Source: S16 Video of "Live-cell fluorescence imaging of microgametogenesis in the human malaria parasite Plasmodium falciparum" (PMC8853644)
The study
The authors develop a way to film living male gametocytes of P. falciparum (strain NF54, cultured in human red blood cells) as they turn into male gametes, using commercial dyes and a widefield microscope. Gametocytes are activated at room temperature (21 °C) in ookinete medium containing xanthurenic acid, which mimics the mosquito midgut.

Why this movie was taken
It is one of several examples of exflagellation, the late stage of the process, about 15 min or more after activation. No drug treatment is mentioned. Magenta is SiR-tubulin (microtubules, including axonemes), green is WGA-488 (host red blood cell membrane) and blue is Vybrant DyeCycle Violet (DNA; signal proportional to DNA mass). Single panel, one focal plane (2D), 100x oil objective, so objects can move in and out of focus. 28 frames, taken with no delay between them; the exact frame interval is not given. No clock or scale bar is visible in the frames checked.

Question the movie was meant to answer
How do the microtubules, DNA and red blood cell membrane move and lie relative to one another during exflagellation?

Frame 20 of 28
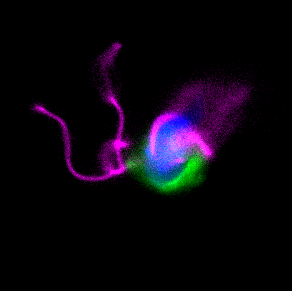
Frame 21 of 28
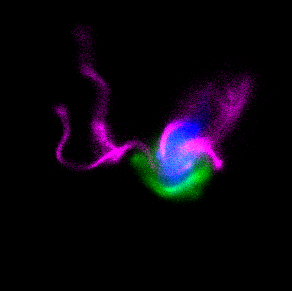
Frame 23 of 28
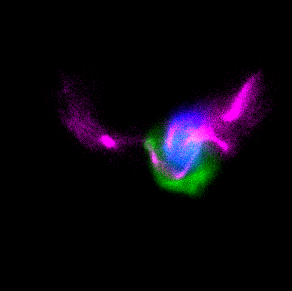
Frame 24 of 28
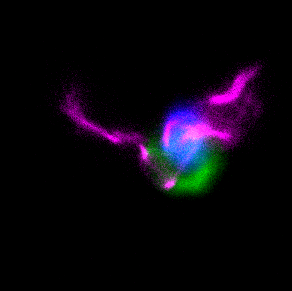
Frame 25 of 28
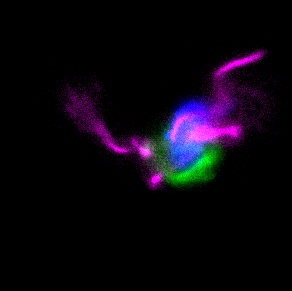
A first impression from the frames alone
DNA enters an already beating flagellum as a continuous strand still joined to the main mass, and trails behind the tip. Seen: a faint DNA taper on this side appears in frames 20-21, blurs, returns in frame 25, and becomes a strand in frames 26-28 that runs into the main DNA mass. In frame 27 the distal part of the flagellum lacks visible DNA. In frame 28 DNA reaches farther from the body than in frame 27 and the neck is thicker. Inference: a genome may be extruded late, after much of the axoneme is already out, and possibly before genomes have fully separated. The displayed signal in the strand is well below one eighth of the total, so this may be only part of a genome. Better focus could explain the apparent advance.

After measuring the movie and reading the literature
DNA strand lies along a male gamete's tail
In one filmed malaria parasite, a strand of DNA reaches from the parent's DNA mass along the near part of one beating male-gamete tail while the tail's tip is bare, as earlier electron microscopy would predict; that the DNA moves outward between frames is not shown.

What could not be tested comes first. One focal plane, clipped display values and no basal-body marker mean this film cannot show whether DNA moves outward, how much of a genome is present, or when the nucleus divides. The evidence is one flagellum of one cell.

A male malaria parasite makes eight genomes in one nucleus and sends one out with each flagellum. The first reader saw DNA in a beating flagellum, joined to the main mass and advancing.

The DNA is real. Magenta fills red and blue equally, so subtraction isolates the DNA dye; the left-hand flagella then give zero in the strand frames, while the upper right one keeps a strand in frames 26-28. Blurred tapers lie there in 20-21 and 25. In two of three strand frames, 26 and 27, the tail continues about 35 pixels past the DNA with no dye signal on over 300 unclipped pixels each. Frame 28 cannot test this because the tip is out of focus. DNA can be followed from body to strand in frame 27; saturation hides the crossing in 28.

The advance is not supported. Straight distance rises 78, 84, 90 pixels, but length along the strand is 49, 43, 54, and sharpness and brightness rise together. The thicker neck fails for the same reason. Frame 28 reads 12.2% of displayed DNA, near one eighth, so a partial genome is not supported either.

DNA lies beside the axoneme probably because the tail beats between colour exposures, but only one of three frames fits the earlier tubulin image better; frame 26 fits its own frame.

No other movie of three shows a clear strand. S17 has a taper at flagellar bases, S15 isolated spots in 3 of 39 frames, and S7 a tail almost without excess blue.

The source paper says each axoneme carries a haploid genome out, and its schemes show this, without describing the strand in the passages read. The arrangement is known in P. berghei: the basal-body end leaves first, and volume electron microscopy shows nuclear portions on exiting axonemes. DNA-positive gametes there average one full genome.

The best reading is ordinary genome inheritance, about 75% likely for this flagellum. Seen: position, a bare tip in two frames, continuity in projection. Inferred: pulling, outward motion and late division. What remains new is one live P. falciparum view, of modest interest.

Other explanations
1. A strand of unchanged length that comes into focus (for the apparent advance only): about 75%. For: taper already in 20-21, path length not monotonic, sharpness and brightness rise together. Against: radial distance rises over three frames, which straightening of the bend can also give. It is compatible with the best explanation.
2. A complete, already separate haploid nucleus overlapping the body in projection: about 15%. For: single plane; hidden crossing in 28; S15 shows detached spots. Against: signal at all radii in 27, wide root in 28.
3. Chromatin spilling from a damaged cell: about 5%. For: authors note phototoxicity. Against: narrow and follows the axoneme.
4. Bleed-through or colour artefact: under 3%.
5. The sideways DNA-axoneme gap. Beating between sequential colour exposures is the likely cause (about 80%), but the test is mixed: mean distance from DNA to tubulin of the previous/same frame is 12.0/4.0 px in 26, 2.1/2.3 in 27, 2.1/3.5 in 28. Only frame 28 clearly favours the earlier tubulin image, so colour order is not established.

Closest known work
Nearest: PMC10719364 (opened; P. berghei, volume EM, 5 exflagellating cells): basal bodies protrude first, each with an axoneme and haploid nucleus; nuclear portions associate with and coil around exiting axonemes, coils continuous with the nucleoplasm. Same arrangement; fixed, other species. What is left as new is one live P. falciparum example, without demonstrated motion.
PMC4441282 (opened; P. berghei): basal-body end emerges first, SAS-6 at protruding tips.
PMC12222016 (opened): one DNA segregation and nuclear division during budding; DNA in budding flagella; DNA-positive wild-type gametes average 1C, 'all-or-nothing', which goes against a normally partial genome.
PMC10470552 (opened; P. falciparum): without EB1, gametes form but most lack nuclei, so tail exit can be uncoupled from DNA.

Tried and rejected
Raw blue channel as DNA: contains all magenta. DNA fraction as a test of partial genome: clipped. Radial tip distance as proof of advance: path length disagrees and focus improves. S2 Fig DNA panel as a repeat: S7 pixels do not support it. Firm claim that frame 28 DNA was imaged with the previous tubulin position: weakened, supported in 1 of 3 frames. S15 spots as a repeat: only 3 of 39 frames pass as isolated.

